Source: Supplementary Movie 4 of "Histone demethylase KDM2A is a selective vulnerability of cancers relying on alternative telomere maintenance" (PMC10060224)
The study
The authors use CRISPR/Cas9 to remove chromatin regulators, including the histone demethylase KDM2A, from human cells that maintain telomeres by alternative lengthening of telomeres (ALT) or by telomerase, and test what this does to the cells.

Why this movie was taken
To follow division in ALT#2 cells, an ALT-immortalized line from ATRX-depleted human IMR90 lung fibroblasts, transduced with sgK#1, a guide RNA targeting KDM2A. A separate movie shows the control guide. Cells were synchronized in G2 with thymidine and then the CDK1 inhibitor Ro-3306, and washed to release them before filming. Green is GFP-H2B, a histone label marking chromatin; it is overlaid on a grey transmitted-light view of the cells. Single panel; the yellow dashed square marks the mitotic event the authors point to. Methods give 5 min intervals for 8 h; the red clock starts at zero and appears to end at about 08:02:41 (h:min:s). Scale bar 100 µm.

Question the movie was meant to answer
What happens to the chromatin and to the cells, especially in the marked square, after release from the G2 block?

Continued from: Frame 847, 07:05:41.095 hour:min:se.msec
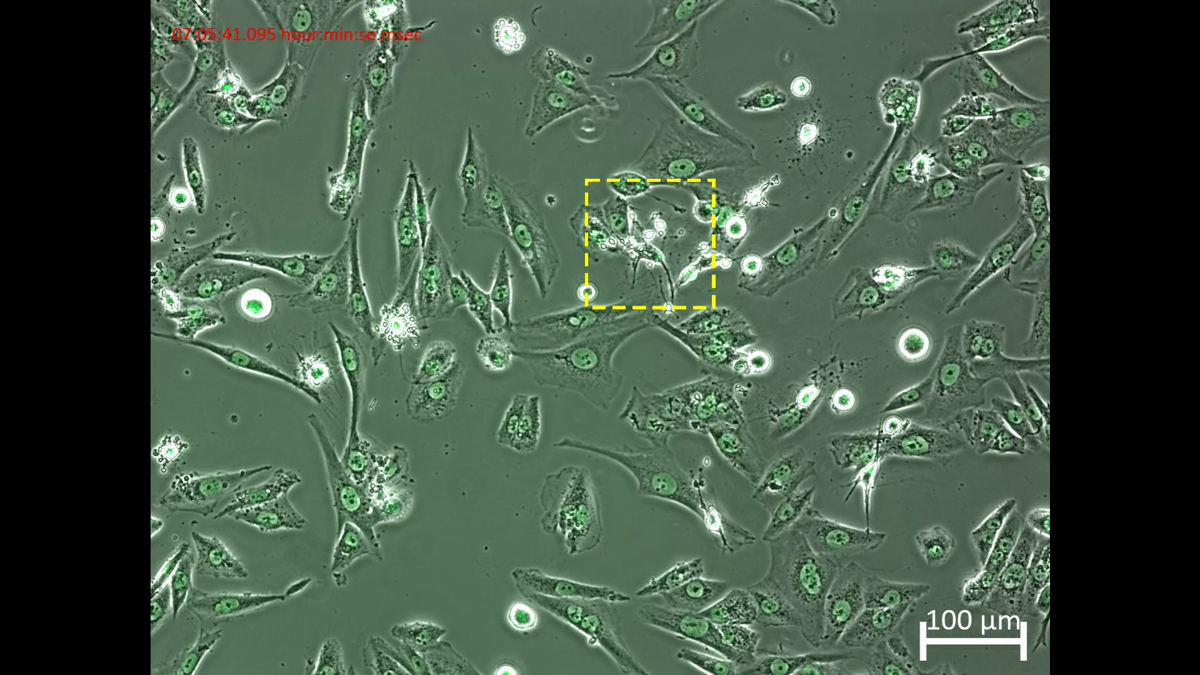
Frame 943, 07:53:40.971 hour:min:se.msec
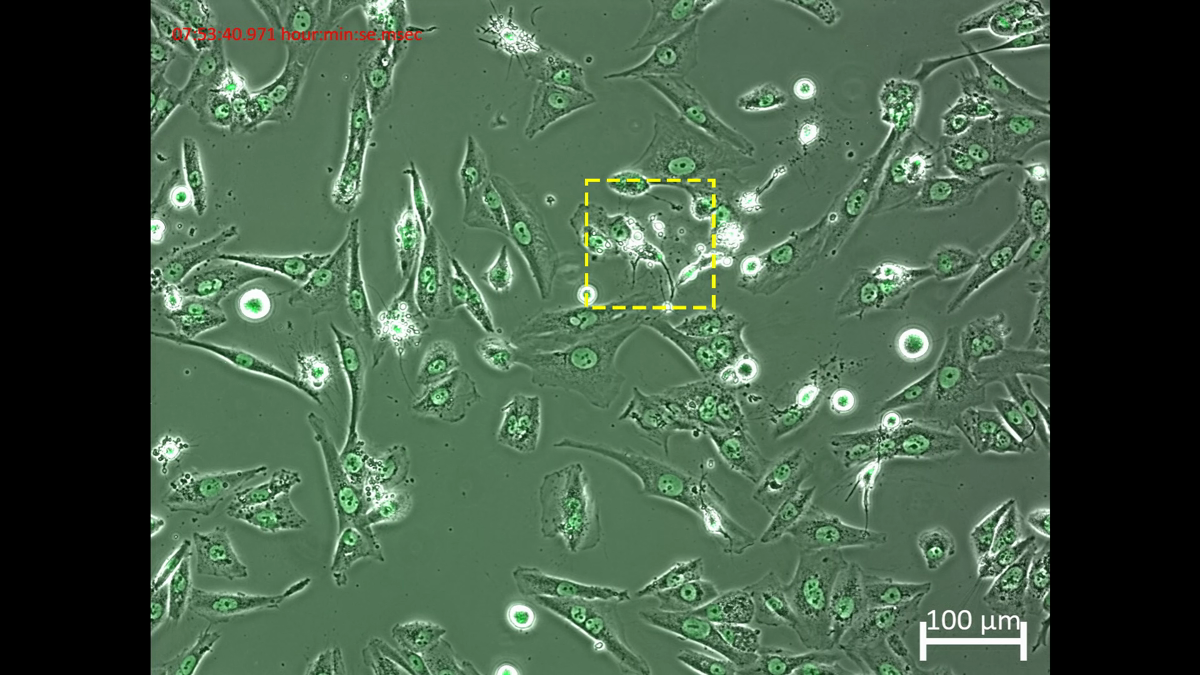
Arrested cells are still failing as filming nears its end. The sphere just right of the square keeps a smooth, bright rim until about 7:38, then becomes a crowded rosette of blebs by about 7:44, its H2B dwindling with no furrow or pair. That abrupt loss of cortical control again favours apoptosis over division. The top-centre rosette gradually flattens into a spiky, elongated body around one small H2B mass, as the marked cell did, probably as blebs collapse and residual attachments pull on it. The marked cell's remnants gather into a tighter refractile clump without respreading, further weakening abortive exit.

The large upper-right cell and the one in the gap keep several H2B bodies within one outline, supporting survival after chromosomes separated but cytokinesis failed. The large spheres at the left, right of centre and bottom remain undivided. Two slender cells left of the square shorten and brighten, perhaps entering mitosis late, though stress could do the same. Lasting arrest followed by death, or separation followed by failed division, recurs here, but tying it to KDM2A loss needs the control.

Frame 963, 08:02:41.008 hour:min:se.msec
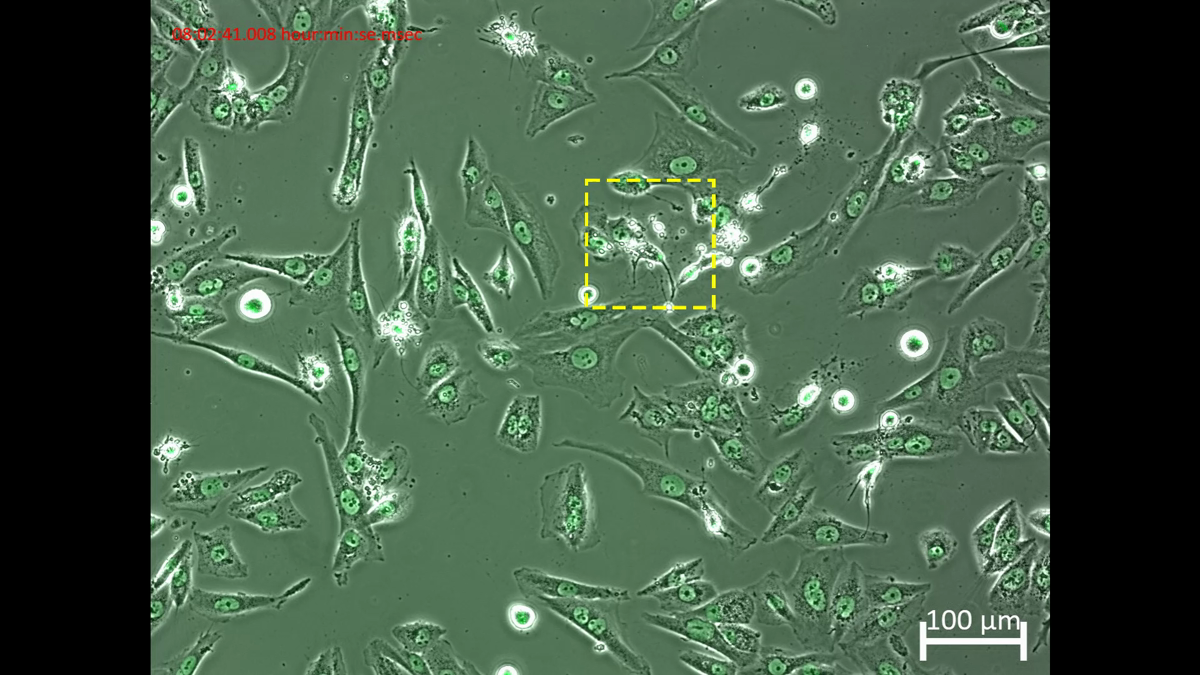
Little changes in these last nine minutes: most cells keep the fates already reached. The marked cell's remnants stay as refractile beads and strands without respreading, so death after nearly three hours of arrest remains the best reading. The large spheres at the left and right of centre still hold undivided H2B, so whatever blocks anaphase is unresolved in them. The sphere at the bottom of the field stays slightly oval around one H2B mass, with no furrow or pair.

The two slender cells left of the square stay contracted and grow more refractile, and one at the upper right corner gathers into a rounder, bright-edged body. Late mitotic entry or stress could explain these.

Over eight hours, prolonged rounding often ended in apparent apoptosis. A few cells separated their chromosomes, usually with heavy blebbing, and three of these clearly rejoined into one outline. In the control-guide movie many cells also stay round for hours, but more of them eventually separate two chromatin masses. That fits an added segregation defect after KDM2A targeting, though unresolved telomere entanglement remains a guess.

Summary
After CDK1 inhibitor washout, a subset of these ALT fibroblasts entered mitosis asynchronously, and few divided. The marked cell was retracting around condensing chromatin at 0:00 and spherical by about 0:12-0:15. Between 0:32 and 0:35 its H2B collapsed by about 40 per cent in area, probably at nuclear envelope breakdown. From about 1:44 to 2:45 H2B formed a bar like an edge-on metaphase plate, which broadened to a rounded mass by about 3:05 without anaphase. The cell blebbed from 3:20 and by about 4:08 had drawn out into fragments that never respread, probably apoptosis after arrest.

Other rounded cells followed several courses. Several blebbed and collapsed around one shrinking H2B mass (from about 1:05 to 7:44), including the top-centre sphere after about three hours with a plate. At least five separated their H2B: a small lower-right cell (1:20), one beneath the scale bar (1:44), the cell in the gap (1:56), the large upper-right cell into about four masses (3:05) and one toward the right margin (4:20). The last three rejoined into one outline. One cell respread undivided by about 2:30, and the large spheres at the left and right of centre stayed undivided at 8:02. Many spread cells kept interphase nuclei, while new cells rounded as late as about 6 hours.

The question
The movie answers what happens to the marked cell well, but explains why only partly. Its chromatin condenses, aligns and loses alignment without separating before the cell fragments: 0:35 shows the collapse, 1:56 the plate, 3:05 its loss, 3:23 the burst and 8:02 the remnants. In the control-guide movie the marked cell also stays round for over two hours but then separates two chromatin masses at about 3:38, and at least eight other cells do so between about 1:20 and 6:30. Two burst in rosettes. Long rounding is therefore not specific to KDM2A targeting, since it also occurs in the control; what differs is how often cells reach anaphase or die. This rests on one field each, followed by eye. KDM2A loss cannot be confirmed in any single cell, and no marker shows checkpoint activity, caspases or telomeres. Failed separation of entangled telomeres is compatible but untested here.

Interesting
Chromosomes align but do not part. The marked cell, the top-centre cell and the large sphere right of centre each form an H2B bar; in the marked cell and the large sphere it later spreads into a rounded mass. Prolonged metaphase can scatter chromatids as cohesion fails (PMC3149067), though a plate turning face-on would look similar. I am fairly sure of the bars, less of the scattering. Confocal imaging with kinetochore, spindle and telomere markers would test it.

Separated chromosomes often end in one cell. The gap cell, the right-margin cell and the four-lobed cell split their H2B, then share one outline, which fits furrow regression, as seen in other human cells (PMC4891019). I am confident of the separation and rejoining, not of the cause, and the control needs the same scoring. A membrane marker and anillin or midbody reporter would test it.

Arrested cells reach different fates at different times. The marked cell bursts after about three hours, whereas the sphere at the left stays undivided for over seven. In drug-arrested cancer cells, death signalling and cyclin B1 loss compete independently (PMC3006339); that may apply here. Imaging cyclin B1 and a caspase reporter, with MCL1 manipulation, would test it.

